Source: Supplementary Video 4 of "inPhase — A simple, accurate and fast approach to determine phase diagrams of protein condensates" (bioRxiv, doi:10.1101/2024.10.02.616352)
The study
The authors develop a way to measure phase diagrams of purified proteins in closed, water-in-oil emulsion droplets of known volume, from images of the protein-rich phase. They use it on FUS and PGL-3 at different salt concentrations and temperatures.

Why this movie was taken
It belongs to a set of four temperature-shift experiments on FUS, each at a different salt and protein concentration. No cells are present. By file order and caption, this one is 15.9 µM FUS::GFP in 300 mM KCl, pH 7.4; the frames do not print the condition. One emulsion droplet on a temperature-controlled stage is shown as a maximum projection of a spinning-disc stack (1 µm z-steps, 40x air objective). The signal is FUS::GFP fluorescence in false colour, apparently dark blue for low and yellow for high. The planned shift is 35 to 10 °C and back to 35 °C. Time (mm:ss) is printed top left, temperature top right; stacks were taken every 10 s. The last usable frame reads 03:40, 18.4 °C. Scale bar is given as 5 µm, but the related figure says 50 µm, so scale is unsure.

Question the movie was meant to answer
How, if at all, does the distribution of FUS::GFP in the droplet change with temperature, and at which temperatures?

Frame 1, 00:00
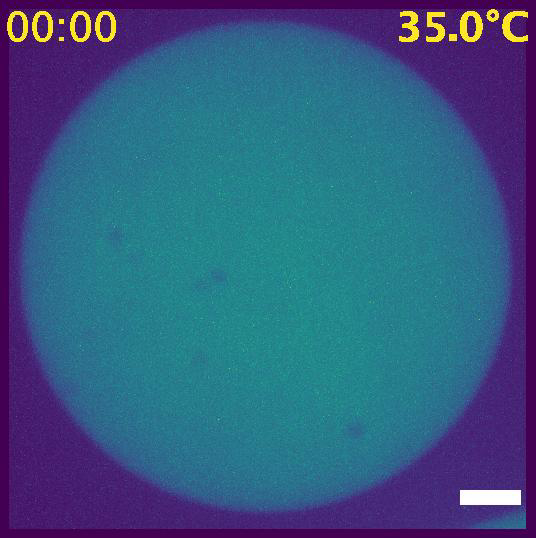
The system is purified FUS::GFP dissolved in salt buffer and sealed in a water-in-oil droplet, a test tube of fixed volume that protein should not leave. FUS is an RNA-binding protein. From other work, tyrosines in its disordered, prion-like domain and arginines in its RNA-binding regions act as weak, multivalent "stickers". When attraction between the chains outweighs the entropy of mixing, and the concentration exceeds saturation, FUS separates into a dense liquid and a dilute phase. At 300 mM KCl, salt probably screens part of this attraction, raising the saturation concentration. Cooling is expected to lower it, so the planned shift to 10 °C asks whether 15.9 µM FUS crosses the phase boundary, at what temperature, and whether rewarming reverses it. Because total protein is fixed, the volume of any dense phase reports how FUS divides between the phases.

At 35.0 °C, FUS appears to be in a single, well-mixed phase: its fluorescence fills the droplet smoothly, with no compact bright condensates even in the close-up. The gradual dimming toward the rim probably reflects droplet curvature and optics rather than protein depletion. FUS is therefore probably below saturation here, although clusters too small to resolve would not show.

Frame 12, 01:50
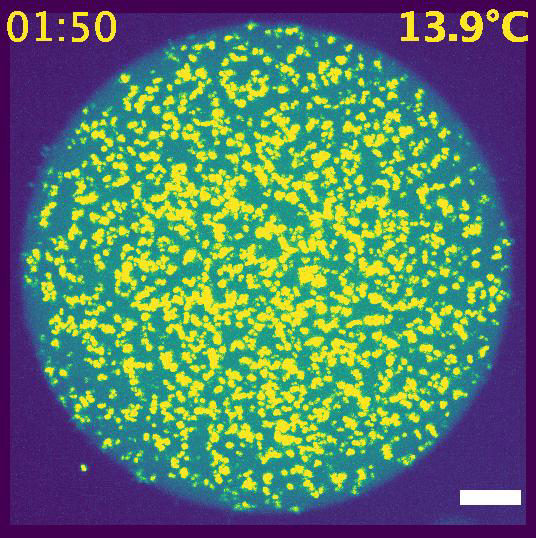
FUS has crossed its phase boundary on cooling: hundreds of compact, FUS-rich condensates now fill the droplet, with dimmer, dilute FUS between them. The protein stayed in one resolvable phase through 16.3 °C (01:40), with at most a lone faint speck, and within the next 10 s, by 13.9 °C, condensates came to cover about 40% of the projected droplet. Cooling probably lets sticker attractions outweigh mixing entropy, lowering saturation below 15.9 µM. Nucleation and stage-to-droplet thermal lag can delay onset, so this bracket may lie below the true boundary; so abrupt a start suggests that FUS was already well supersaturated when it nucleated.

So many small condensates spread across the droplet suggest nucleation at many sites during a fast quench, with FUS diffusing only a short way to the nearest one. Lumpy groups could be condensates touching before fusing, or ones at different depths overlapping in the projection, which also exaggerates dense-phase volume.

Before onset the whole droplet brightened smoothly by about a quarter between 35 and 16.3 °C. This is probably GFP fluorescing more strongly when cooler, although unresolved clusters could contribute.

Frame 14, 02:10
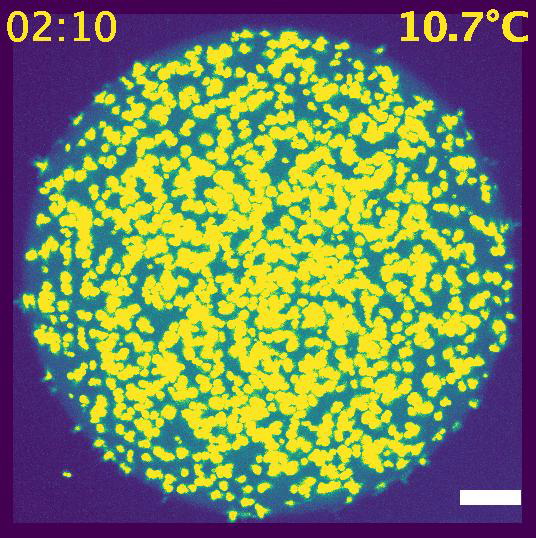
FUS keeps leaving the dilute phase and joining the condensates as the droplet cools from 13.9 to 10.7 °C. The condensates are visibly larger and cover more of the droplet, while the solution between them dims. Because GFP should, if anything, shine brighter when colder, this dimming points to real depletion of dissolved FUS, as expected if cooling keeps lowering saturation. Bleaching would probably not track condensate growth so closely.

Most growth came in the first 10 s, by 12.0 °C, probably because the supersaturated FUS had only short distances to diffuse. Over the next 10 s, the condensates changed less in coverage and more in grouping: the finest ones are now scarce and neighbours form lumpy clusters. Collision and fusion probably contribute, with scalloped outlines suggesting incomplete rounding, but overlapping depths could look the same, and individuals cannot be followed at 10 s steps. The condensate signal sits at the display maximum, so it cannot report their internal FUS concentration and may inflate their apparent size.

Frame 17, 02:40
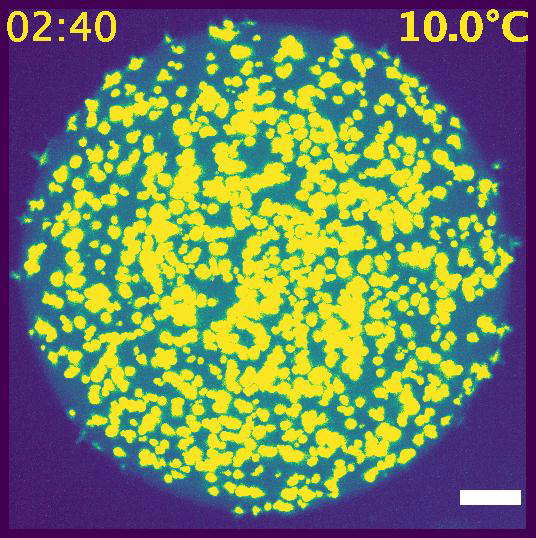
With cooling levelling off near 10 °C (9.8-10.7 °C), FUS shifts from mainly leaving solution to mainly reorganising its dense phase. The dilute phase dims little further, suggesting that dissolved FUS is near its new saturation concentration. Meanwhile the condensates become fewer and coarser, with larger rounded bodies, chunkier clusters and wider FUS-poor gaps.

Their projected coverage falls without the dilute phase brightening, so dissolution is unlikely: merging packs the same volume into less projected area, as would more overlap in depth. Condensates change position extensively between 10 s stacks, so they are mobile and should collide often. Coalescence, driven by interfacial tension, is therefore the likeliest route; Ostwald ripening, in which FUS diffuses from small to large condensates, is probably slower. Lumpy clusters persist, so some contacts may be relaxing slowly, although no single fusion can be followed. Settling of the dense condensates could also crowd them, but the projection hides depth.

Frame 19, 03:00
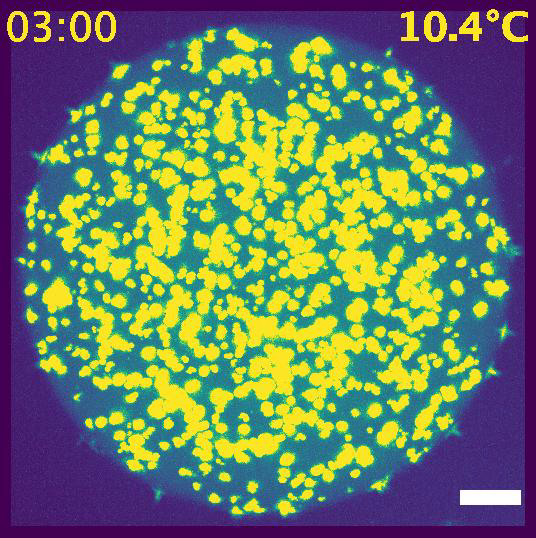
FUS stays divided between dense and dilute phases, close to the balance reached at 02:40. The temperature has passed its minimum and risen only from 10.0 to 10.4 °C, which should barely raise saturation. Accordingly, the dilute phase shows no clear brightening and no general dissolution is visible.

The condensates cover less of the droplet in projection, about 50% against 56% at 02:40, with wider FUS-poor gaps between them. Separate rounded condensates are no clearly larger than before, so further coarsening is possible but not shown. Merging or stacking in depth could reduce the coverage. So could a small loss of dense phase: returning only a few percent of the total FUS to solution would shrink the condensates this much yet hardly change the brightness of the dilute phase.

Small round condensates still sit beside scalloped clusters, so coarsening is far from complete. The condensates rearrange too much between stacks to follow any one cluster: its shape could reflect slow fusion, but new contacts could equally be replacing clusters that have already rounded up. Persistent clusters are therefore not evidence that FUS has gelled; rewarming will test reversibility more directly.

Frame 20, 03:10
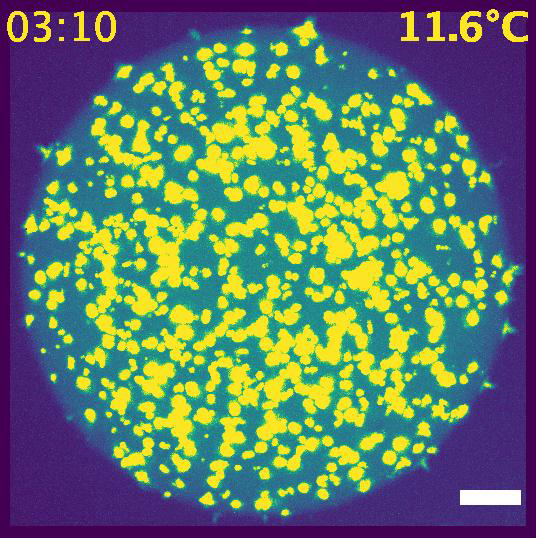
Rewarming has probably begun to return a little FUS from the condensates to solution, although the system is still firmly two-phase at 11.6 °C. The dilute phase between condensates looks slightly brighter than at 10.4 °C, and the condensates cover less of the droplet. Warming should dim GFP, so a real brightening would mean more dissolved FUS, as expected if saturation rises and condensates shed protein to match it. The change is small, however, and light from out-of-focus condensates could contribute.

Loss of dense phase need not explain all of the reduced coverage. Condensates are again extensively rearranged, and large compact bodies remain beside small round ones and scalloped clusters, so merging and overlap in depth probably continue. Small condensates have not disappeared wholesale, which argues against rapid dissolution. Clearer evidence of reversal would be further brightening of the dilute phase together with shrinkage of condensates of all sizes.

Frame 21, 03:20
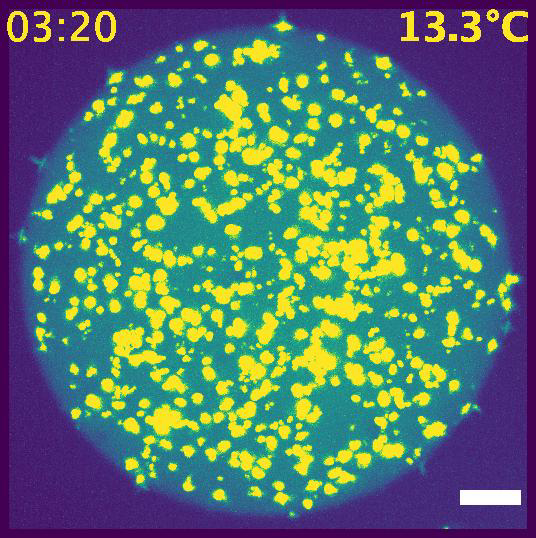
Rewarming from 11.6 to 13.3 °C is now dissolving part of the FUS-rich phase, which strengthens the tentative reading at 03:10. The dilute phase brightens again across the droplet while the condensates cover clearly less of it. Merging or overlap in depth could reduce coverage but would not put FUS back into solution, and warming should dim GFP. The likely cause is that rising saturation leaves the solution undersaturated, so FUS detaches from condensate surfaces and diffuses into the widening gaps.

Faint specks, some below display saturation, now lie between the condensates. They are probably small condensates close to vanishing, since their high surface-to-volume ratio lets them dissolve first, though blur or motion could also make them faint. Large clusters persist, and the condensates still rearrange too much to measure any one shrinking. The system remains two-phase, as expected at a temperature where cooling also showed condensates (13.9 °C).

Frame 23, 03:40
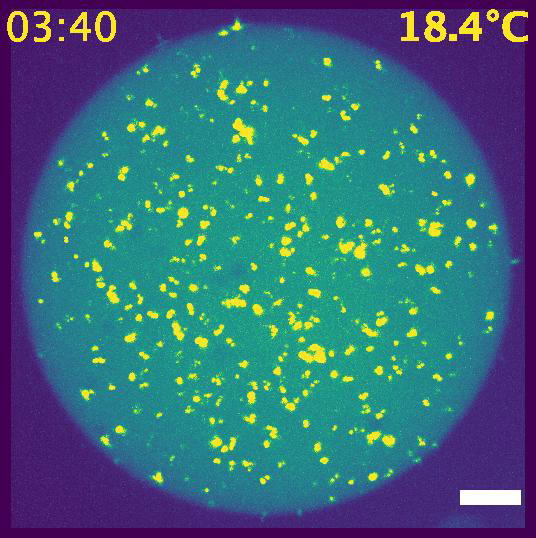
Rewarming is now dissolving most of the FUS-rich phase, giving the clearer evidence of reversal sought at 03:10. By 15.6 °C the largest clusters have broken up or shrunk. By 18.4 °C mostly small, scattered condensates and faint specks remain, and projected coverage has fallen from about 35% at 03:20 to 9%, while the dilute phase has brightened despite the dimming that warming should cause in GFP. The brightening was large to 15.6 °C and slight after that. Rising saturation probably lets mixing entropy win over sticker attractions, so FUS leaves condensates of all sizes, not only the small ones. The scarcity of big clusters suggests many were touching or overlapping condensates that separated as they shrank, though none can be followed individually.

This rapid loss argues against gelation of most of the dense phase. FUS was in one resolvable phase at 16.3 °C during cooling, yet condensates persist 2 °C warmer, at 18.4 °C. The equilibrium boundary may lie near or above this temperature, with nucleation having delayed onset on cooling, but slow dissolution or thermal lag could also preserve the condensates. Remixing is not yet complete.

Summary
FUS::GFP molecules attract one another through weak, multivalent contacts. When total protein exceeds the saturation concentration, FUS splits into condensates and a dilute phase, exchanging protein within a closed droplet. At 35.0 °C (00:00), and still at 16.3 °C (01:40), FUS showed one resolvable phase. By 13.9 °C (01:50), hundreds of condensates had formed throughout the droplet, probably because cooling lowered saturation below the protein present. They grew as the solution between them dimmed, to 10.7 °C (02:10). Near 10 °C (02:40-03:00), dissolved FUS was roughly steady while projected coverage fell. Condensates first became fewer and coarser, probably by coalescence, although no single fusion could be followed.

Rewarming reversed the partitioning. A slight brightening of the dilute phase at 11.6 °C (03:10) became clear at 13.3 °C (03:20). By 18.4 °C (03:40), mostly small, scattered condensates remained; by 25.3 °C (04:00) only a few dozen specks. None was found inside the droplet at 32.8 °C (04:30) or later, apart from one bright particle that drifted across and beyond its outline and so probably lay in the oil. Back at 35 °C, brightness returned to within about 2% of its starting value. The visible dense phase therefore behaved as a reversible condensate, not a gel or irreversible aggregate.

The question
The movie answers this well in kind and partly in number. Temperature redistributes FUS: one phase at 00:00, two at 01:50, more dense phase at 02:10, most dissolved by 03:40, one phase again by 04:30. The dilute-phase changes run opposite to GFP's own temperature response, which supports real transfer of protein. Extrapolating that response from the one-phase stretch, and taking the display as linear, the dilute phase near 10 °C held roughly two-thirds of its expected brightness, and over nine-tenths by 18.4 °C.

The transition temperature is only bracketed. Visible condensation on cooling began between 16.3 and 13.9 °C. On warming, dissolution was clear by 13.3 °C, but condensates survived to at least 25.3 °C, with isolated faint specks to about 31 °C. Supersaturation before nucleation, slow dissolution and thermal lag can all widen this gap, so neither value is an equilibrium boundary. The salt condition is inferred from file order.

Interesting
Condensates rearrange almost completely in every 10 s interval from 01:50 to 03:40, including the cold hold, so the ramp alone is not the cause. If the bar is 50 µm, they are roughly 10 µm wide, too large for Brownian motion to do this; sedimentation or thermally driven flow could mix the droplet and promote collisions. Sure of the movement, unsure of the cause. Test: faster imaging with inert tracer beads at constant and changing temperature.

Scalloped clusters persist while cold, then largely break up into small condensates on warming. In other work, condensates of the FUS low-complexity domain formed in the cold showed arrested coalescence and dissolved on heating (PMC8811844). Slow fusion of that kind is possible here, but so are overlap in depth and movement during the z-sweep. Low confidence. Test: image individual z-planes quickly, and measure fusion times with optical tweezers at each temperature.

Reversal looks more complete here than in two of the companion movies. Those listed as 100 and 150 mM KCl keep scattered bright specks after return to 35 °C, more than they had at the start, whereas the 200 mM movie and this one nearly or fully clear. Lower salt may leave stronger, slower-dissolving FUS contacts, although protein concentration differs too. Moderately sure of the difference, unsure of the cause. Test: hold each condition longer at 35 °C, and vary salt at one FUS concentration.

